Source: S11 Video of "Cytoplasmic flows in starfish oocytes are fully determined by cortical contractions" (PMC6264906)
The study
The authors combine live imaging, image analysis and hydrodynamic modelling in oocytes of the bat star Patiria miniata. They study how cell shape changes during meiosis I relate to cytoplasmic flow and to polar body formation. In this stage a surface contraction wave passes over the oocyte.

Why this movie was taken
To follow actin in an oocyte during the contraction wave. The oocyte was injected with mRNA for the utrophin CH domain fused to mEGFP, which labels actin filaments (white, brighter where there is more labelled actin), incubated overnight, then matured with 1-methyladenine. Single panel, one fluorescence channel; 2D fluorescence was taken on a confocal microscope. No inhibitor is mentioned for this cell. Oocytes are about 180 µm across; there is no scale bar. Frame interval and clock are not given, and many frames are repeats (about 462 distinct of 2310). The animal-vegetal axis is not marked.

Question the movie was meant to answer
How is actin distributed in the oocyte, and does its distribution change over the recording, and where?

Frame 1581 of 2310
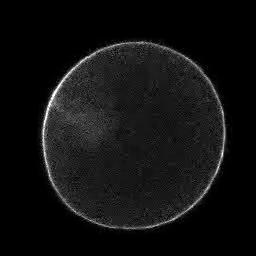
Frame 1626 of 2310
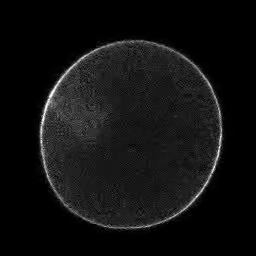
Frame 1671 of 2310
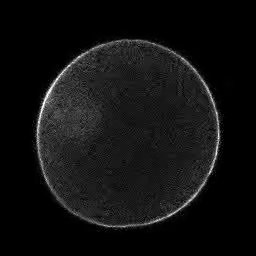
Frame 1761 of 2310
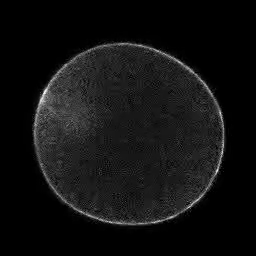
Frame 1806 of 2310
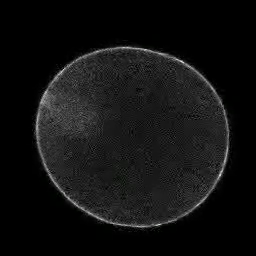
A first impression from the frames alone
Zone of cortical actin loss runs ahead of the contraction and closes inward on the spindle site. Frames: the animal cap does not simply fade. Its shoulders dim first (about 1581-1713), leaving a short bright stretch over or just beside the patch (1713-1761). That spot then fades too (1779-1826), before the straightened contracting cortex arrives and actin returns (1841-1896). Other starfish work describes vegetal-then-animal actin accumulation and a drop in tension at the pole. Inference: the wave may be a trough of disassembly followed by a crest of contractility. The falling Cdk1 gradient could first release cap filaments, softening the pole before it bulges. The edge-to-centre order of loss is not explained by the background.

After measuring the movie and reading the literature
Actin-poor zone sweeps ahead of contraction wave
In one starfish egg cell, before the contraction wave reaches the pole where the tiny polar body will bud off, a zone of reduced cortical actin label closes on that pole from both sides, shrinks the bright actin cap to a spot and then dims the spot; a second cell shows a dip before the wave but not a clear inward sweep.

Limits first: the inward-moving loss of actin is clear in 1 of 2 actin-labelled oocytes. No membrane marker, 3D volume or inhibitor movie with actin exists here, so filament loss, its cause and softening are not tested.

After germinal vesicle breakdown, the S11 oocyte builds a bright cap of cortical actin label at the animal pole. The paper uses the movie to show actin at the polar body. Unwrapping the cortex shows a dark V of low utrophin closing on the pole from both sides, then a brighter V on the flattened, contracting cortex.

Half-loss occurs near frame 1569-1601 at 84-90 degrees from the pole, 1665-1693 at 30-36 degrees and 1769 at the pole. The order holds on each side (r = -0.90 and -0.95), with four intensity measures, and is absent in two earlier windows. The cap narrows from 42 to 10 degrees. At frame 1713 its centre keeps 91% of its earlier signal and its shoulders 65%. The last spot falls from 616 to 365 between 1741 and 1805 and recovers with the contracting band. Two results weaken the start of the story: up to frame 1673 a rescaled fade fits too, and some central pixels are near saturation.

Is it filament loss? Stretching would broaden the cap. Instead it narrows, and its area-weighted signal falls 41% while the sector area changes by 4%. Tangential flow was not measured. Net filament loss is about 65% likely.

The second oocyte (S12) has a 17-19% dip before its crest, but the inward order appears on one side only, the actin/myosin order disagrees between sides, and myosin falls 7-9%. It supports a dip, not a front. Other movies opened carry no actin label.

Control by falling Cdk1 fits a published gradient; low animal-pole tension around bulge onset is published in another species. Both are consistent, neither tested. The last spot needs no protection by the spindle, since a converging front reaches it last.

Nearest known work, Satoh 2013, already has low animal-pole actin and tension around the bulge; contraction and Rho waves are also known. What I did not find is the travelling trough eroding the cap from its edges; Hamaguchi 2007 was unreadable. The decisive test is utrophin over a membrane marker in several oocytes, with Rho or ROCK blocked.

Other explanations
1. Stretching of the animal cortex dilutes the label. For: contraction has begun vegetally by about 1600-1650; the pole later bulges. Against: the cap narrows, and sector area changes only +4% for a 41% fall. Tangential flow of material was not measured. 15%; may add to the late loss.
2. Advection squeezing the cap towards the pole. Against: peak and total both fall. 4%.
3. Focus, tilt or membrane-folding change. For: no membrane marker; oocyte moves; 7-9% myosin fall in S12. Against: similar order on both sides in S11 and recovery at the same place. 12%.
4. Bleaching or global decline (mean 596 to 289 over the movie). Against: order survives division by the frame median; null windows show none. 2%.
5. Uniform fade plus saturation creating an apparent bright centre. Not excluded up to frame 1673; excluded for 1713-1781 by affine misfit and unsaturated shoulders. 2% as the whole story.
6. Loss of utrophin binding rather than of filaments: cannot be excluded.

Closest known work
PMC3832532 (opened; Satoh et al. 2013, citing Hamaguchi et al. 2007, which I could not read): nearest. Same: before the bulge, actin and tension are greater vegetally than animally; both later fall at the top of the animal pole. Left as new: a travelling trough ahead of the contraction band, with edge-to-centre erosion of the cap. Their local map, normalised to cortex 20 um below the pole, shows a rise near the pole before the bulge; in S11 a similar ratio (centre over shoulder) rises 1.97 to 2.98 mainly because the shoulders dim.

PMC5636809 (opened): travelling Rho/myosin II band guided by a Cdk1 gradient, and a separate relaxation wave at M-phase entry; no F-actin trough at exit in the passages read.

PMC7705106 (opened): Lifeact and Rho waves converge on the animal pole in the same species; Arp2/3 inhibition enhances Rho; no trough described in what I read.

PMC9206115 (opened): Rho, RGA-3/4 and F-actin waves; RGA-3/4 follows the Rho crest; not loss ahead of it.

PMC7158055 (opened): review of starfish oocyte actin and stiffness; no trough in passages read.

PMC6264906 (source, opened): see above.

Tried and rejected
Uniform fade: rejected for 1713-1781, not rejected up to 1673. Bleaching: rejected. Choice of cortex measure: four measures agree. Null windows: no front. Stretching or squeezing: disfavoured by narrowing, falling total and +4% area. Clean replication of inward order in S12: tried, came out mixed. Lag in minutes for S11: not given, no clock. S9 as a test for a trough without contraction: unusable, transmitted light. First automatic crest search was unreliable within 8 deg of the pole and vegetally; replaced by half-loss and half-rise times.

